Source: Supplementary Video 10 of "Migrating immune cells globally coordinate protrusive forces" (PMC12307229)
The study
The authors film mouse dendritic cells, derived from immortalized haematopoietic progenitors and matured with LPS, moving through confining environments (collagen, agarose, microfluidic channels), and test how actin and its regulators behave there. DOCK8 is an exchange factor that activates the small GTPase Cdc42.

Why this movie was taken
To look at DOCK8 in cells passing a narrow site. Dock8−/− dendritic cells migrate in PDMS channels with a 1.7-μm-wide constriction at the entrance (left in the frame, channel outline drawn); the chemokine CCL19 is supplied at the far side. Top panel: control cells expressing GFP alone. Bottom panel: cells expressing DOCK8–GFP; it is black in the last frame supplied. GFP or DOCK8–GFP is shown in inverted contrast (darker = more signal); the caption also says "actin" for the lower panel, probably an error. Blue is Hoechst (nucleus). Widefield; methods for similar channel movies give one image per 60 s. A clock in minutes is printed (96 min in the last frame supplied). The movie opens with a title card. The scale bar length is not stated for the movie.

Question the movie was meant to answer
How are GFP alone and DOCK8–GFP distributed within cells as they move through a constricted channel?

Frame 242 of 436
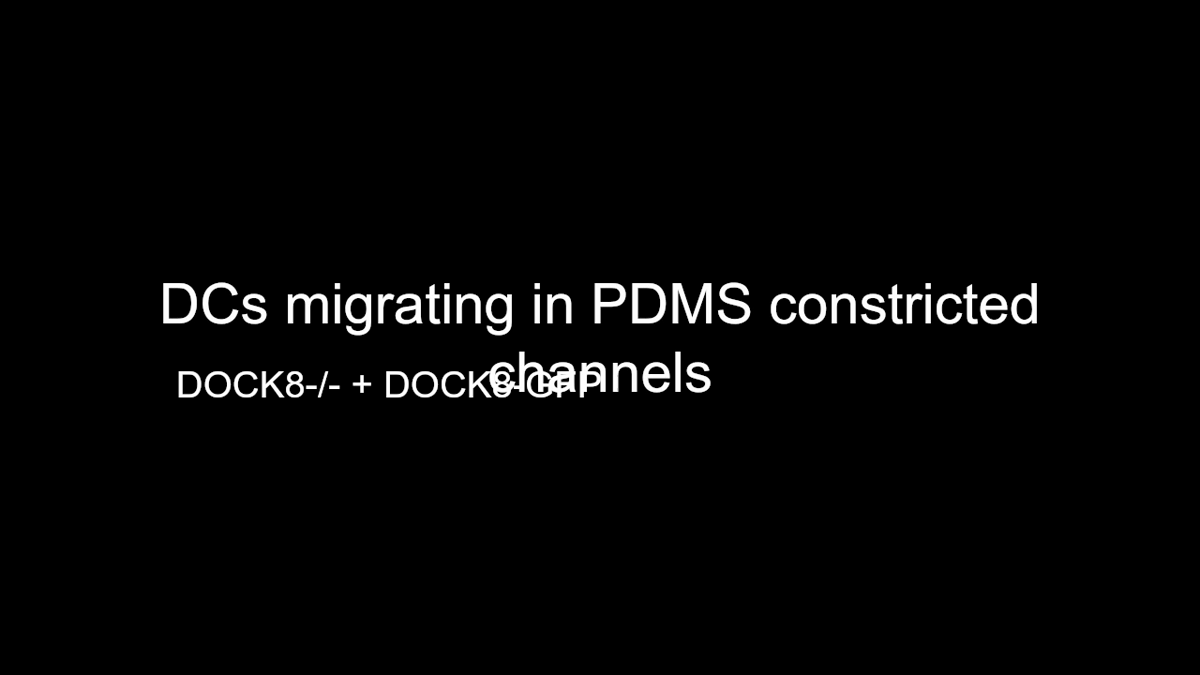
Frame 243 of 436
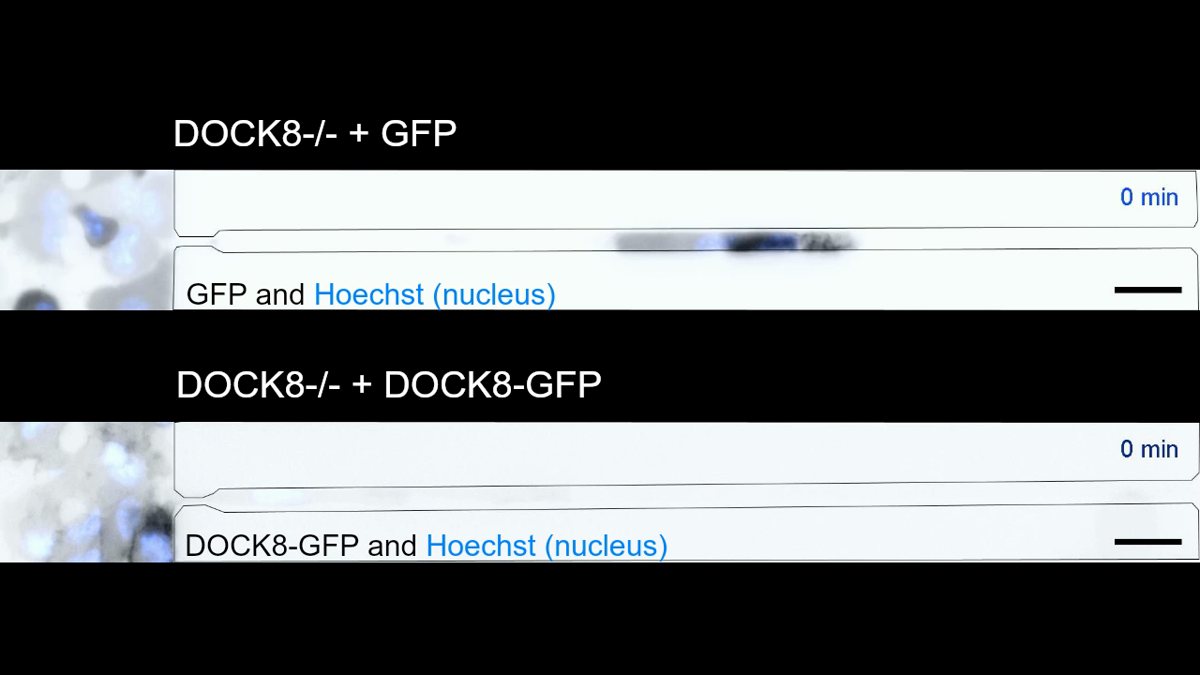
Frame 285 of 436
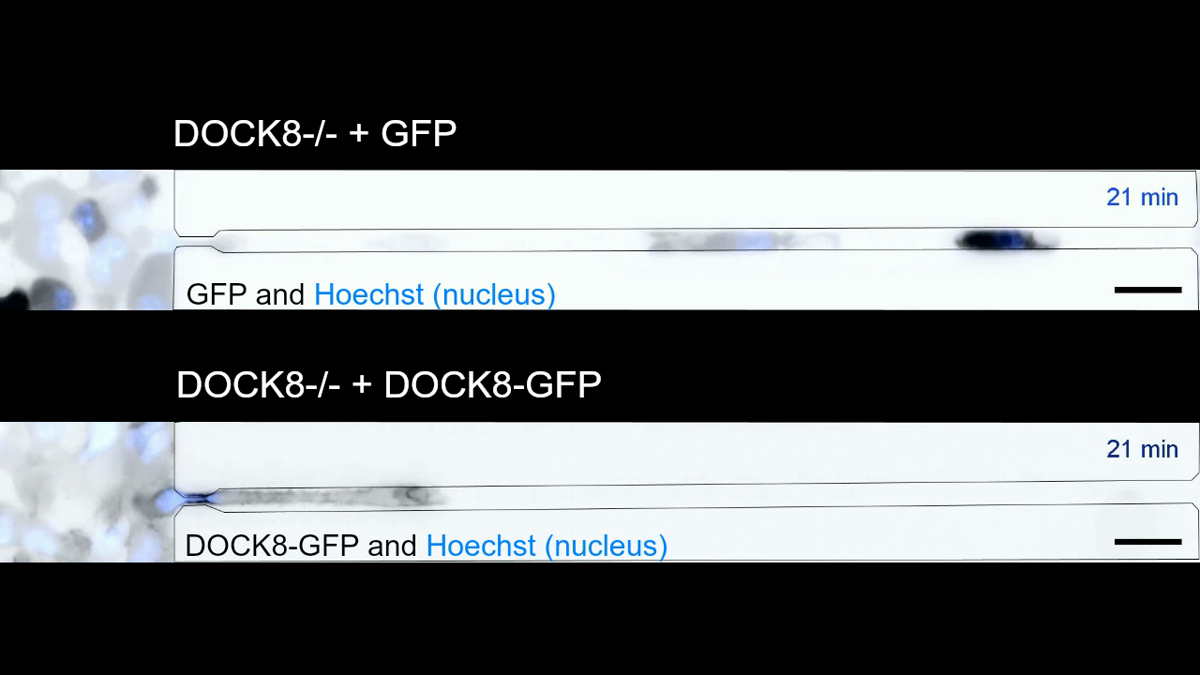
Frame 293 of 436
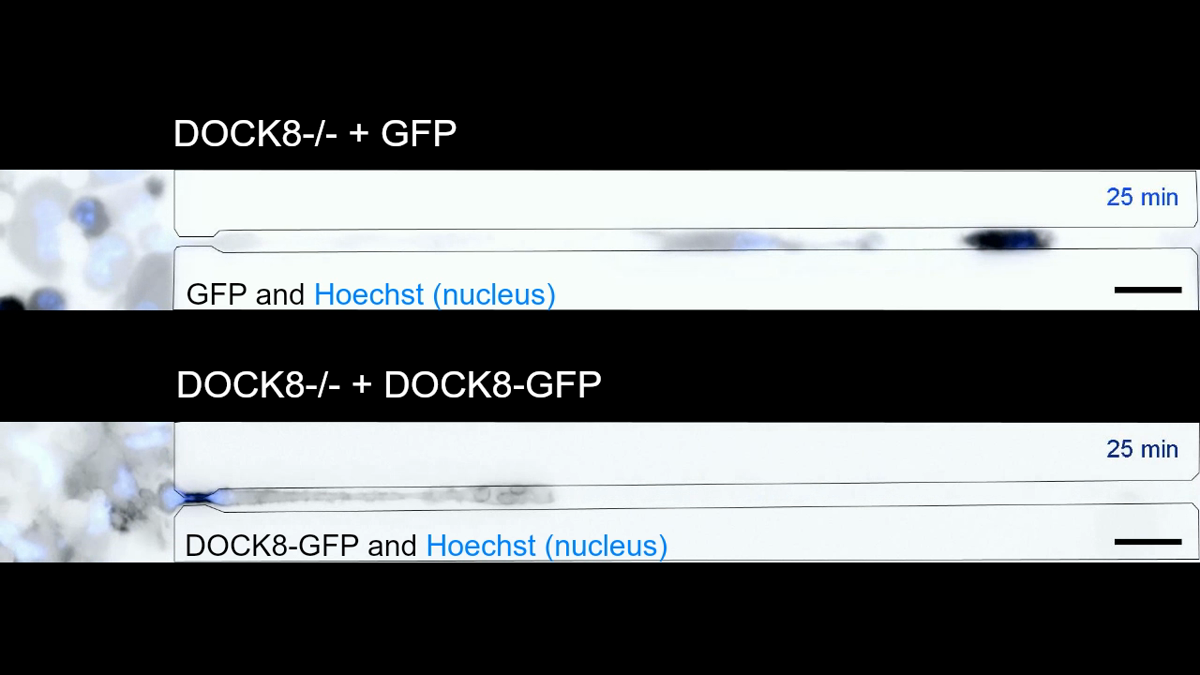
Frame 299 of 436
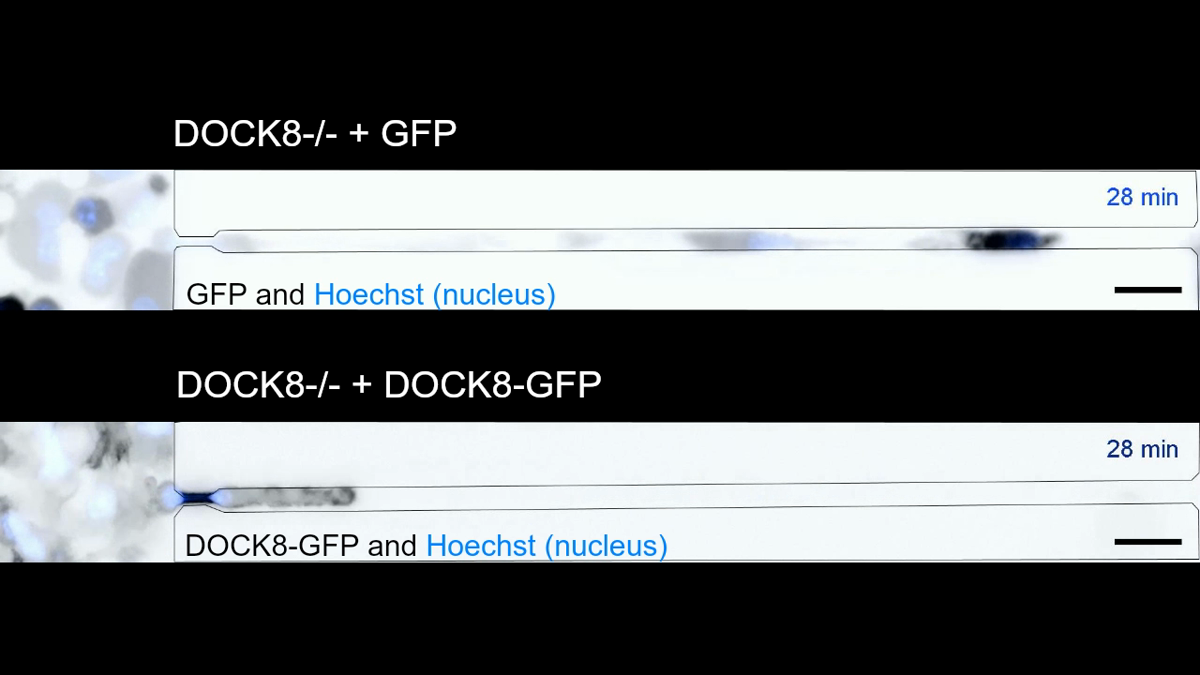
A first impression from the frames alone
DOCK8 loads the pore before the nucleus arrives, nearly empties as the front slips back, then reloads. Seen: dense DOCK8-GFP fills the pore by 3 min, well above the wider front beyond. At 12-13 min the pore holds only a pale neck with DOCK8 on both sides. It is dense again by 15 min, and the nucleus enters only at 20-21 min. A narrow gap should dim a thickness-based signal, so local enrichment is likely. The title gives accumulation at the constriction. The reversal within minutes, while the cell still spans the pore, is the less expected part: wall contact alone may not hold DOCK8 without the nucleus, and holding it may need forward flow or pressure. This is inference from one cycle in one cell.

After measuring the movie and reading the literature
Squeeze-point DOCK8 pool empties, then refills, once
In one immune cell reaching through a 1.7-µm gap, the dense pool of the actin regulator DOCK8 in the gap fell for about two minutes to the level expected of an inert filler as the front slipped back, then returned as the front advanced, all before the nucleus entered.

What cannot be tested comes first: this is one event in one cell, with no volume dye, actin or MTOC marker in it, and no second DOCK8-GFP movie. The event is real; its cause is open.

To pass a gap narrower than its nucleus, a dendritic cell builds a central actin pool, for which DOCK8 is needed. The paper summarises DOCK8 at the constriction as one ratio per cell (about 1.6, against 0.77 for GFP). In this cell the enrichment was lost and regained within about three minutes.

DOCK8-GFP fills the pore at 3-11 min with the nucleus outside, falls from about 200 (clipped) to about 80 at 12-13 min, and is back to 194 at 15 min. Relative to the adjoining channel it is 3.0-fold, then 0.76 and 0.67, then 3.0 on average; GFP alone in the same windows is 0.68, range 0.48-0.99. So the pore fell to the level of an inert filler while cytoplasm still bridged it. Focus, illumination, splicing and small drift do not explain this. The nucleus enters at 20 min.

Where the DOCK8 went is unsettled. A bright patch appears beside the nucleus in the same image (107 to 234), but outside signal tracks pore loss only weakly (-0.34) and stays raised after the pore refills; a neighbour could own the patch.

The first reader's mechanism is partly supported. Sitting in the pore was not enough to keep DOCK8 there in this cell. The nucleus is not required, since the pool was full twice without it. Forward flow is not generally required: the pool survived 3 of 4 front slips, all three with the nucleus in the pore, and the first two minutes of the fourth. 'Nucleus lodged or front advancing' fits, from one contrast. Loss of compression as the neck stretches, or spontaneous fluctuation, are live alternatives.

Pre-nuclear loading is in the paper. Central actin is also shown to fluctuate in one cell under agarose (Extended Data Fig. 4i) and to rise as a lamellipodium retracts (Extended Data Fig. 4g). What I did not find in print is DOCK8 itself leaving and re-entering a pore; the referee's request for DOCK8 dynamics was answered with accumulation only. This is therefore a new case of a known kind, and Shen et al. (T cells, cited) was not available to check.

In Video 2, 0 of 2 LifeAct entries lost the pool, but neither front slipped. A decisive test images DOCK8-GFP, volume dye and MTOC at 5-10 s in many hesitating cells.

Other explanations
1. Neck stretched off the walls, so less compression releases DOCK8. About 35% as trigger; volume was not imaged. Against volume loss alone: before the dip the pore is 3-fold above the front, against 0.68 for GFP, so filling does not make the signal.
2. Spontaneous waxing and waning of the central pool, unrelated to the slip. About 25%. For: Extended Data Fig. 4i shows central actin varying severalfold over tens of minutes in one cell. Against: the fall here takes about 1 min and reload matches re-advance; but this is 1 event.
3. Two cells, or the outside patch belongs to a neighbour. About 12%: front and neck are continuous, but nuclei merge at 14 min (area 1160 px against 960 and 858).
4. Focus or illumination. Below 3%: background 242.7 throughout, sharpness within the range of neighbouring images.
5. Pinch-off of the front. Below 5%: neck 79-84 against 0-5 for an empty pore.
6. Pressure pushes the pool forward. Possible in part: the pool centroid moves from 200 to 208-213 px during loss, and front integral goes 94 -> 125; but it was already 103-162 at 8-10 min, so this gain is not decisive.
7. 20-min dip: exclusion by the nucleus (signal split to the walls), a different event.

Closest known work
PMC12307229 (source, opened; nearest): same pool, pre-nuclear loading, and fluctuating central ACTIN under agarose (Extended Data Fig. 4i). Left as new: loss to GFP level and reload of DOCK8 itself at a fixed pore, during a front slip, before nuclear entry (1 event).
PMC4796365 (opened by passages): dendritic cell constrictions; non-passing cells have less perinuclear actin or assemble it in front of the nucleus. Actin, not DOCK8; no reload seen in passages read.
PMC7265309 (opened by passages): protrusions retract when the MTOC passes elsewhere; no DOCK8.
PMC12889812 (opened by passages, preprint): confinement-induced central actin in neutrophils; no DOCK8 imaging or single-pore reversal in passages read.
PMC13314484 (opened by passages, review): cites Shen et al. 2025, Sci Immunol, Dock8-dependent mechanosensitive central actin in T cells; that paper was not available to me and could contain a prior report.
PMC7893821 (abstract only): DOCK8 recruitment by PI(4,5)P2.

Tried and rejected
Focus/illumination, splicing, small drift and pinch-off do not explain the dip. A front-velocity rule fails (correlations 0.10 and -0.24; 3 of 4 slips keep the pool). Backward slide of the pool: not supported, centroid moves forward during loss. Simple transfer from pore to body: weak, correlation -0.34 (99th percentile) and -0.39 (mean). Early GFP ratios (0.39-3.15 before 40 min) were set aside because the signal was too dim or only part of the pore was filled; this choice matters for the GFP comparison. In LifeAct cell 1, pore/front was 0.88 at file frame 277 and 2.5 one step later, so the actin pool can lag front entry. Two GFP crops missed the channel, repeated; the first focus score was dominated by the border, redone in a check.

